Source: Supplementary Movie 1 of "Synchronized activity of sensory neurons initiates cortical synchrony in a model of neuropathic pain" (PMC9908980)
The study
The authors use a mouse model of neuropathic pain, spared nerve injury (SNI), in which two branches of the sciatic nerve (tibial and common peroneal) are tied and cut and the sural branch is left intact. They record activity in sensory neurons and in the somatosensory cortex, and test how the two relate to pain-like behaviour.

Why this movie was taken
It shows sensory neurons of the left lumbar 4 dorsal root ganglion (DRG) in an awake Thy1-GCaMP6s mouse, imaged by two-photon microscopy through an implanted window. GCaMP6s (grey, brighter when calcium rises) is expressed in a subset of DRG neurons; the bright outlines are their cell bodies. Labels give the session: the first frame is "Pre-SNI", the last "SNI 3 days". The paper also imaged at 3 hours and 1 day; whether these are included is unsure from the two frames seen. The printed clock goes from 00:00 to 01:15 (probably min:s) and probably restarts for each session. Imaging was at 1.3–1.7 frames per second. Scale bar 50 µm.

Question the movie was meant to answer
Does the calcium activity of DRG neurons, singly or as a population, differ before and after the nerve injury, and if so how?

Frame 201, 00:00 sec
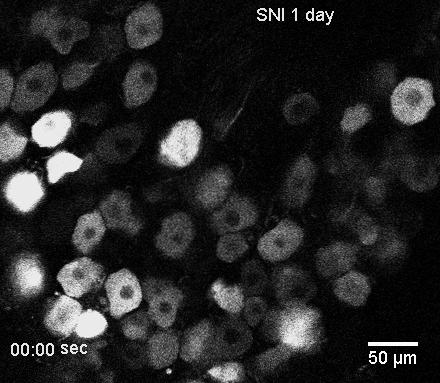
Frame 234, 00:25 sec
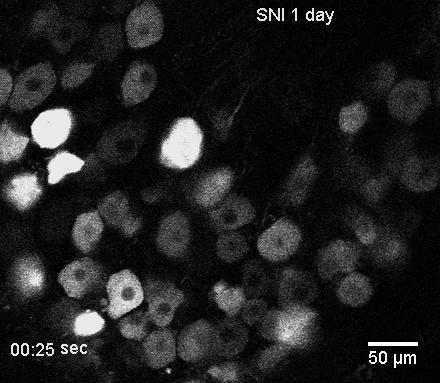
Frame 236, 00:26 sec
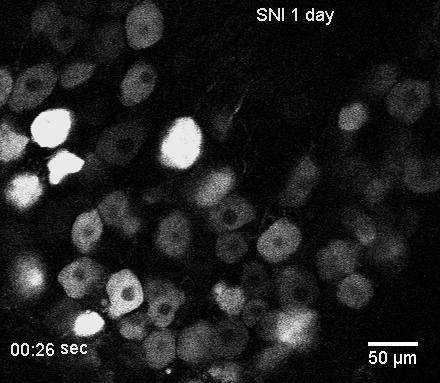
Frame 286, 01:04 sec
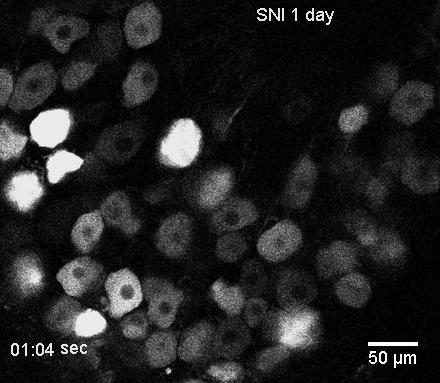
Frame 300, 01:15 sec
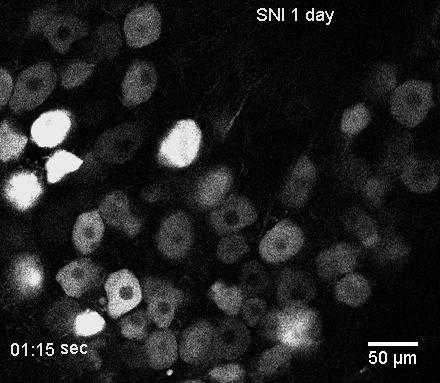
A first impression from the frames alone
Neurons near saturation at 1 day reappear at 3 days as the late, long-lasting set of the second group event. Seen: at 1 day four somata in this region are near saturation: both cells of the pair, the edge soma below them, and the central soma. At 3 days, somata at matching positions are moderate or dim at first. In the second event all four brighten together by frame 383, after the mass ignition at frame 381. Inference: they may be one functional class that changes from sustained calcium to episodic recruitment, for example neurons cut by the same nerve branch or neurons of one subtype. If so, a neuron's calcium state on day 1 could predict its role in the synchronous event on day 3. The focal plane shifted between sessions, so the identity match is probable, not certain.

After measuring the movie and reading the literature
Brightest day-1 neurons glow late on day 3
In one ganglion, four sensory neurons that glowed at the display limit one day after nerve injury have dimmer likely matches on day 3 that join the second group burst one to two frames after its leaders, but two were already bright before injury, only two of the four stayed bright to the end, and whether day-1 brightness predicts the day-3 role is untested beyond this field.

What cannot be shown here comes first. Calling the four somata one functional class needs 3D identity, labels for cut and spared axons, unclipped intensity and more animals. None is in these files, so cause and class are untested.

What is seen is narrower. After spared nerve injury, neurons of this ganglion fire in group events. Four of 4 somata sit near the display ceiling on day 1 (226-233 of about 234). Their likely matches rest at 40-90 on day 3 and gain 107-170 in event 2. All 4 reach half-rise at frames 381.5-382.4, one to two frames after leaders at 380.5-380.8. A landmark fit supports identity for P1, P2 and C; the blurred edge soma misses by 13 px. The field brightens overall and drift is at most 0.4 px, so scaling and in-plane motion do not explain the change. Copied frames do not touch event 2.

Much speaks against one class. Two of 4 were already bright before injury (234, 222). Only P1 and C hold a plateau to the last frame; P2 and E decay and rebound together (r=0.97; P1-P2 r=-0.71). Other cells are as late, and c11 keeps a plateau after only moderate day-1 brightness. P1 and C had joined event 1 too. 'Sustained' versus 'episodic' is unsafe: recording stops while P1 and C are bright, and clipping hides their part in the day-1 group event at frames 277-282.

Prediction is mixed. Across 30 hand-matched cells day-1 brightness relates to late signal (rho=0.41) but not onset (0.28, p=0.27). Without the four it drops to 0.18, and to 0.21 in 24 automated ROIs. Held-out counts depend on threshold (3 of 4 versus 3 of 22, p=0.028; 2 of 4 versus 3 of 22, p=0.155). One post hoc measure, late/peak ratio, survives in 15 held-out responders (rho=0.63, p=0.013).

The source paper reports rising synchrony and calls axotomised neurons likely initiators. It plots example neurons across days, but in the text and figures viewed I found no analysis of resting brightness, order or plateaus. Clustered firing, prolonged DRG calcium and baselines raised by ongoing firing are known. Three of 3 other movies have persistently bright somata without injury.

Most likely these are heterogeneous high-calcium neurons joining a known event. A plateau-prone trait stays possible, at about 14%.

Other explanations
1. One injury-defined class (for example cut tibial/peroneal neurons) turning from sustained to episodic: about 12%. Test needed: branch labelling; cannot be run. For: E and C brighten after injury and fall by day 3; held-out responders with brighter day-1 signal decay more slowly. Against: 2 of 4 bright before injury; divergent kinetics. The paper calls axotomised neurons initiators, whereas these lag the leaders, so it lends no support.

2. Focus or identity error: about 15%, higher for E. Test needed: 3D stacks; not available. For: tissue deformation, E blurred, C blurred before SNI, misses of 9 and 13 px. Against: P2 and C within 4 px, pair geometry kept, nuclei seen on day 3.

3. High expression or clipping mistaken for high calcium: about 10% as main cause, contributing in any case. For: ceiling 234; GCaMP6 reported to saturate near 0.5 Hz in DRG neurons (PMC11017743). Against: the cells fall to 40-90 while the field brightens.

4. Tail of an event before the day-1 recording: under 5% as full cause. For: c23 and the cell at (58,316) are bright at frame 201 and fade. Against: P1, P2 and C hold for 75 s.

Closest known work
NEAREST: PMC9908980 (source, opened): same preparation and movie; synchronous events rising to day 3. Left as new: only a possible within-field link between day-1 brightness and slow day-3 decay, unreplicated.
- PMC12140901 (opened, passages): clustered firing in SNI DRG, linked to vessel movement and Piezo2. Same kind of event; no cross-day brightness link in passages read.
- PMC6625980 (opened, passages): awake DRG imaging; prolonged calcium in 138 of 177 formalin-activated neurons. Same plateaus, different model, no group-event role in passages read.
- PMC11017743 (opened, passages): lidocaine reveals true baseline of active neurons; fast GCaMP6 saturation. Same warning; CFA/arthritis.
- PMC11058805 (opened, passages): Thy1-GCaMP6s awake L4 after SNI, spontaneous activity at 3-5 days; no such link in passages read.
- PMC6529466 (not opened; abstract): intact neurons active after neighbouring nerve cut.

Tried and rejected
- Motion, splicing or global scaling as cause of event 2: rejected.
- Shift-null map correlation (day 1 versus late r=0.62): discarded, because every map including pre-SNI scored significant; it reports where cells are.
- Day-1 brightness predicting onset: rho=0.28, p=0.27, n=17; automated 0.42, p=0.051, n=22; held-out 0.50, p=0.056, n=15. Not established.
- Day-1 brightness predicting frame-381 brightness: rho=-0.07, n=31; event-1 gain rho=-0.16, held-out -0.40, p=0.053.
- Day-1 brightness predicting absolute late signal in held-out cells: not significant.
- Fixed leader order from day-1 event to day 3: rho=0.11 and -0.07, n=7. Within day 3 order repeats between events: rho=0.72, p=0.008, n=12; duration does not (rho=-0.04).
- Pre-SNI brightness predicting late signal: rho=0.18, p=0.40, n=23; automated 0.22, p=0.23, held-out -0.18.

